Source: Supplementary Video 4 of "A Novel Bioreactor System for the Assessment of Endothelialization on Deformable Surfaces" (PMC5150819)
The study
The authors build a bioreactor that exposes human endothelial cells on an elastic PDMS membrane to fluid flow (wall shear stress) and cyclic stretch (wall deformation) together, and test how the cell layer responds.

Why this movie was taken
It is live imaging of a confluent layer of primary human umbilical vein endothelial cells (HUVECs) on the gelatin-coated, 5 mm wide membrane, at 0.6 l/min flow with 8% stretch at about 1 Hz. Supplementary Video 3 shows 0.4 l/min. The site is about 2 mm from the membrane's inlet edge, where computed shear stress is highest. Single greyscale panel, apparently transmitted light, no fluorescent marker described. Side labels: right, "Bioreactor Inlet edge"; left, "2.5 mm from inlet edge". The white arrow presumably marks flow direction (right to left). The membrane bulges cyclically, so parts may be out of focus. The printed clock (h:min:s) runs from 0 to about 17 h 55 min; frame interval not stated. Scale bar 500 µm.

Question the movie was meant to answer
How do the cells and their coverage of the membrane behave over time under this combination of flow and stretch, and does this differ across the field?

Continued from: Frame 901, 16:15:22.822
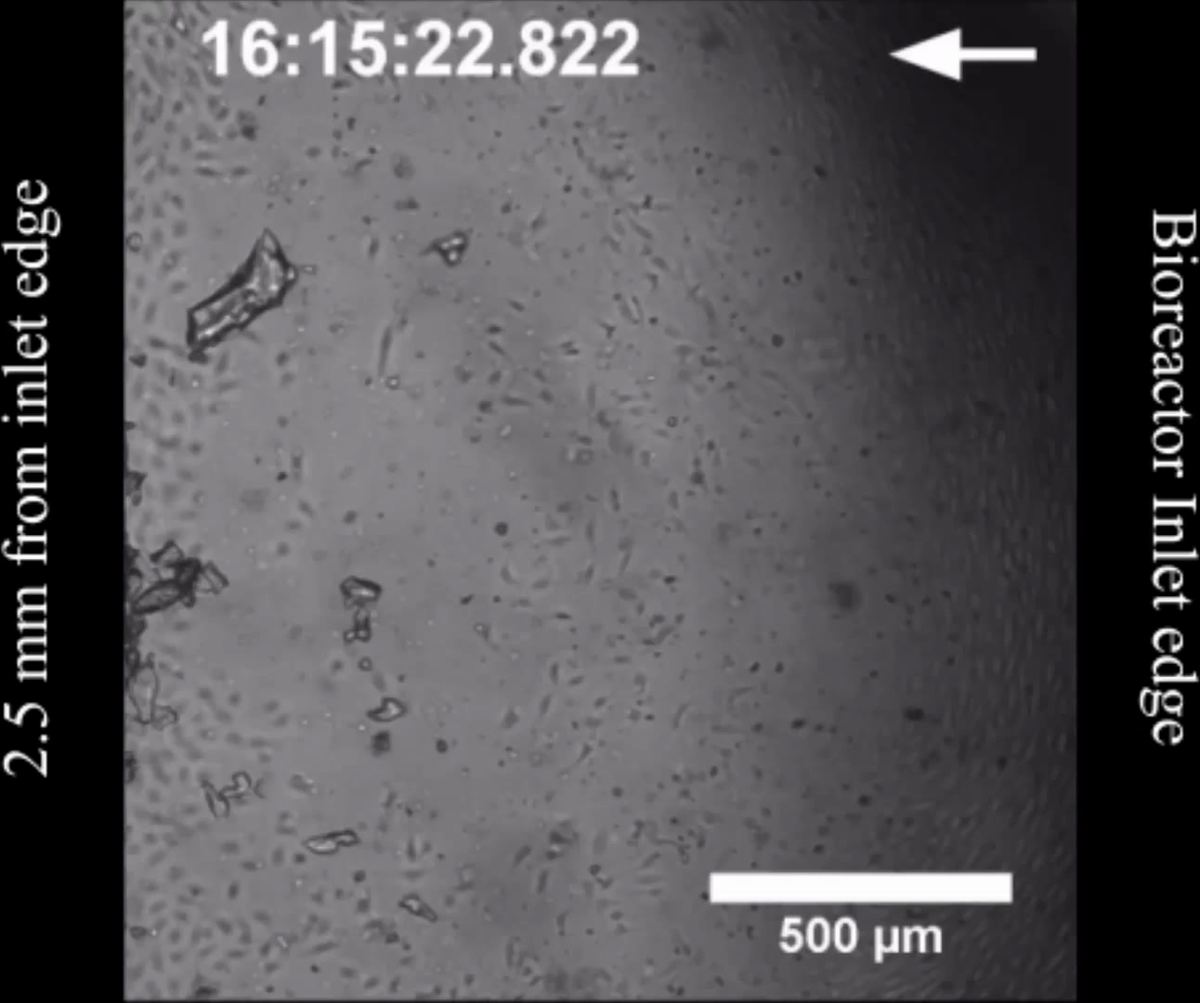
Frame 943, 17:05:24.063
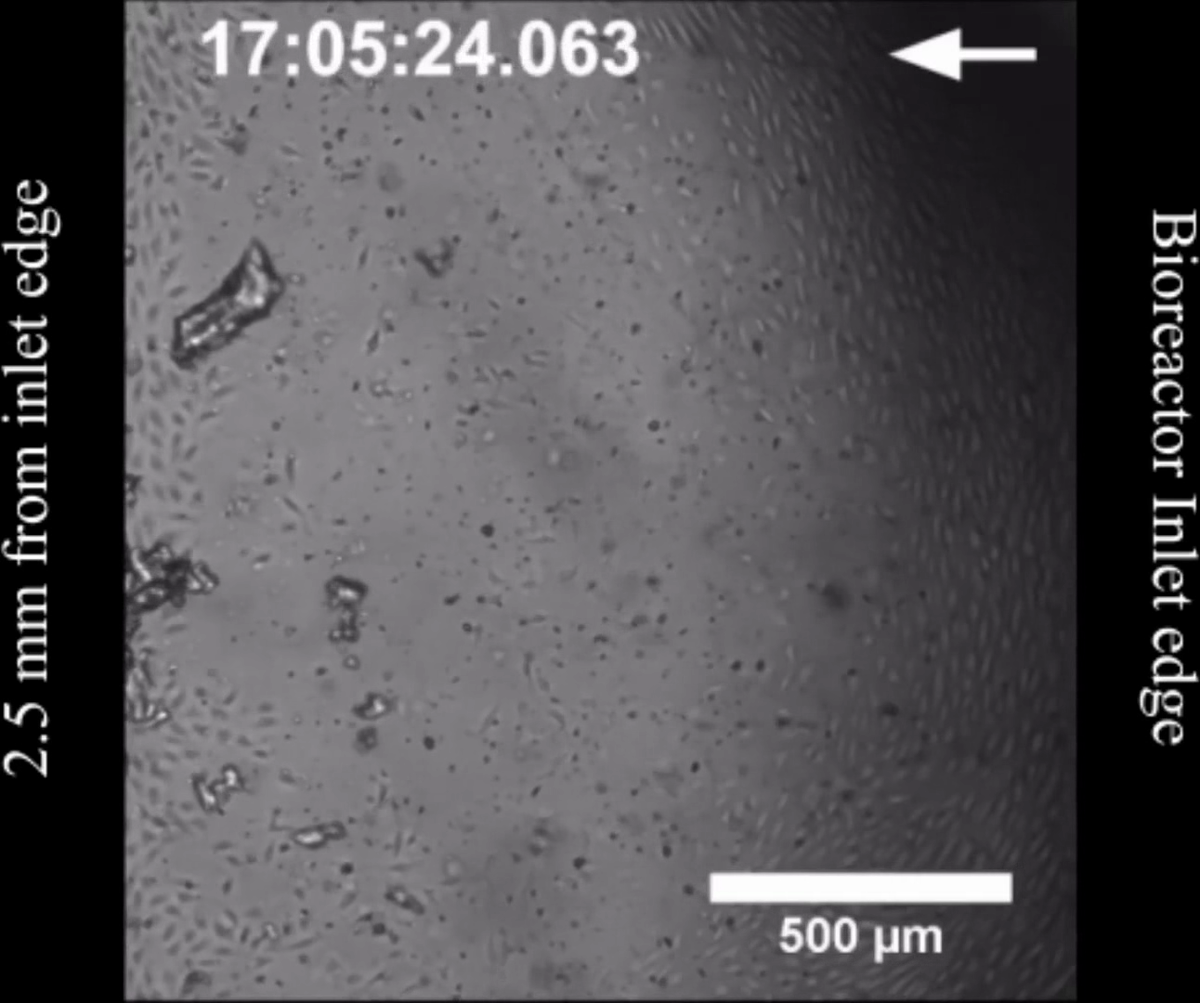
The spindle-shaped HUVEC is remodelling in place, probably releasing adhesions at its lower end and drawing in its tail. By 16 h 40 min a shorter, angular cell occupies its upper end, and it stays there to 17 h 05 min as the membrane moves. The lower end has moved up by about 50 µm relative to the small stuck bodies beneath it. That fits actomyosin pulling in a released tail, as in crawling cells, although replacement by a neighbour cannot be excluded. Its darker body and brighter halo suggest that it is also getting thicker, so this could be the start of rounding rather than adaptation.

Farther down the clearing, the two survivors that had lengthened, one steep and one oblique, persist with little change, so some cells can hold a spread shape in open ground. Such isolated changes still do not reseal the clearing.

The final membrane shift downstream, within half a second, sharpens the dense, steep-to-oblique sheet nearest the inlet and hides many slender cells beside the clearing. It therefore shows no recruitment or loss, but confirms that the inlet-side sheet persists.

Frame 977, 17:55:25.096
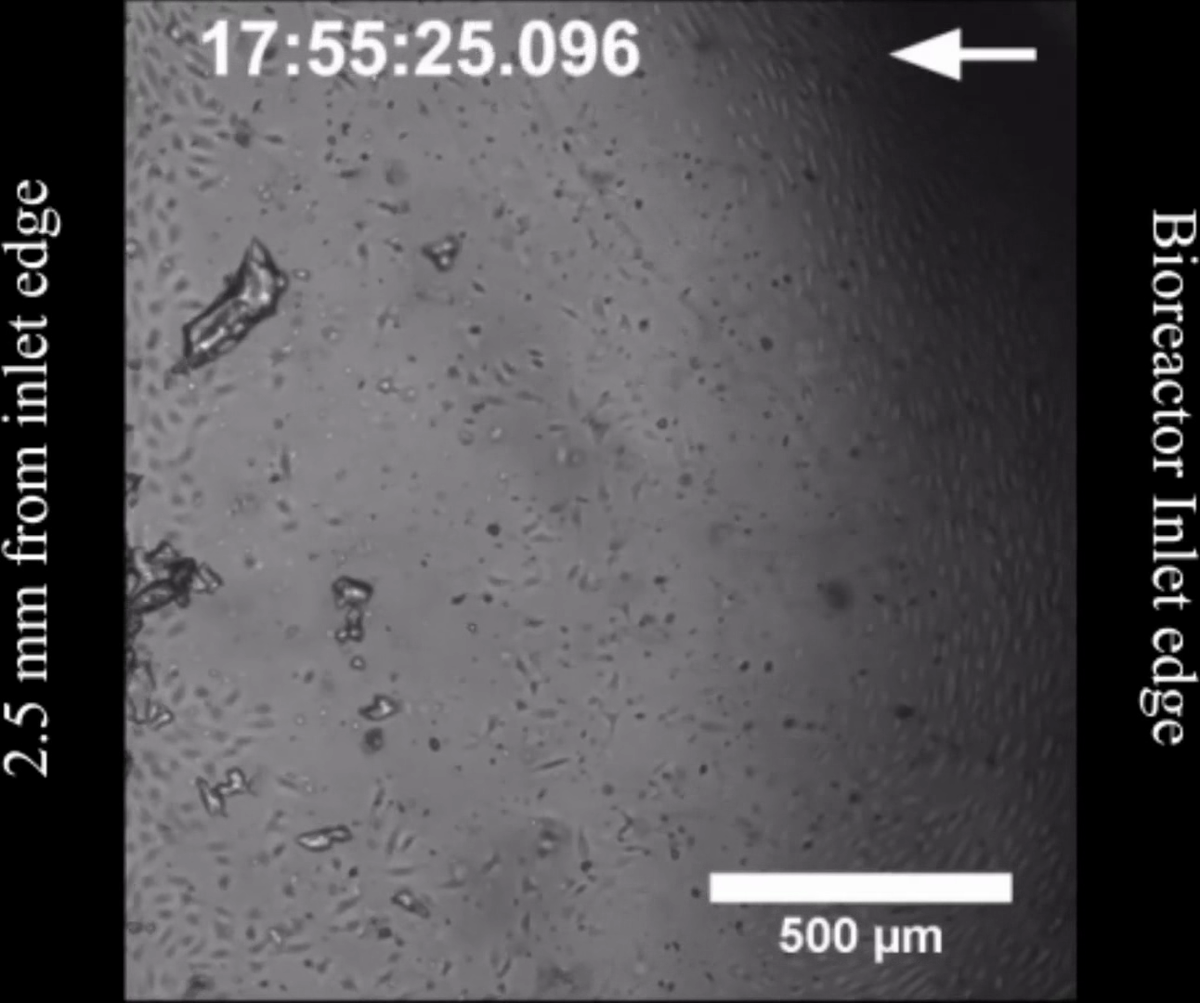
The spindle-shaped HUVEC gives up its spread shape near the triangular body. The shortening I read at 17:05 as remodelling in place now looks more like an early step toward release. By 17 h 30 min a compact, dark body about 25 µm long with a bright halo lies near its former position, as expected of a cell that has withdrawn its adhesions and rounded up. By 17 h 55 min only a small, fainter profile remains within about 10 µm, at every membrane position. The cell probably detached and left a remnant, or shrank in dying, though flattening is possible. Below it, a slender profile still stands in the open ground, so nearby cells do not fail together.

More slender HUVECs, variously oriented, appear on the clearing's inlet side and persist through the 17 h 55 min views. Focus probably reveals many of them, although some may have crawled in.

The movie ends with the dense, ordered sheet nearest the inlet persisting and the clearing unsealed. In the companion movie at 0.4 l/min with the same stretch, no such clearing opens over the same time. The added flow is therefore the likelier trigger of this regional loss, with stretch as a possible partner, although each condition is shown only once.

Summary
HUVECs form a one-cell-thick sheet held by junctions to neighbours and by adhesions to gelatin-coated PDMS. Flow and stretch load both, and the cells respond by remodelling actin and adhesions. Cover looked continuous at 0 h and 25 min. A gap about 100 µm wide opened mid-field by 50 min, near the 2 mm site. By 2 h 30 min mid-field cell profiles had fallen by about a third, and by 3 h 45 min joined clearings had left a packed island. The island's edge tightened by 5 h, loosened from 5 h 25 min, and the island broke into separate, often slender cells by 7 h 30 min. The clearing grew to several hundred micrometres and never resealed by 17 h 55 min. Cells persisted on both flanks: nearest the inlet they turned steeply across the flow within about 2.5 h and stayed dense, while at the downstream margin they stayed mixed in orientation. Probably junctions yielded first, then isolated cells crawled off or detached. No lift-off was caught, though one cell shortened, rounded and left only a small profile at the end. Fast shifts and appearances within half a second were membrane motion and focus.

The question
Largely answered for this condition. Cover was lost regionally: 0 h, 50 min, 2 h 30 min, 3 h 45 min, 7 h 30 min and 17 h 55 min show a clearing opening and growing in the middle to downstream field while cells persist on both sides. The companion flow model places its band of highest shear roughly where the clearing forms, and low shear toward the inlet, where the sheet survives. The companion movie at 0.4 l/min with the same stretch keeps its cover for a similar time. Together these point to shear above what the layer tolerates, with 8% stretch alone not enough at the lower flow. Each condition is shown once, there is no flow-only control, and strain, cell health and coating were not measured. Changing focus limits counts on the clearing's inlet side.

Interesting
Inlet-side cells went from weakly ordered short profiles at 0 h to a shared axis about 10° off perpendicular to the flow, plain by 1 h 15 min and strong by 2 h 30 min, as loss spread mid-field. Cells also lie across the flow at 0.4 l/min, so this order does not itself mark failure. It could be strain avoidance, or the perpendicular alignment that endothelial sheets show at 8 Pa (PMC9165505). Confidence in the ordering is high, in its cause low. Map local strain and shear, run flow-only and stretch-only, and inhibit ROCK.

The island tightened to a sharp rim at 5 h before dissolving. A supracellular actomyosin cable may have gathered the cells and then failed; traction in other endothelia peaks 2 to 6 h after flow starts (PMC9165505). Confidence is low to moderate. Image live actin and VE-cadherin, and inhibit myosin II.

No resealing front crossed the clearing, although isolated cells there stayed active: one crawled about 40 µm per hour to a neighbour, one turned compact and lengthened again, and one spindle-shaped cell crept slowly downstream for about seven hours before shortening and rounding. Cells can therefore move on this ground but do not rebuild a sheet; load, damaged coating or poor cell health could block repair. I am fairly sure of the failure to reseal but not of its cause. Stop flow, stretch or both, then follow recovery with labelled nuclei, a death dye and labelled gelatin.

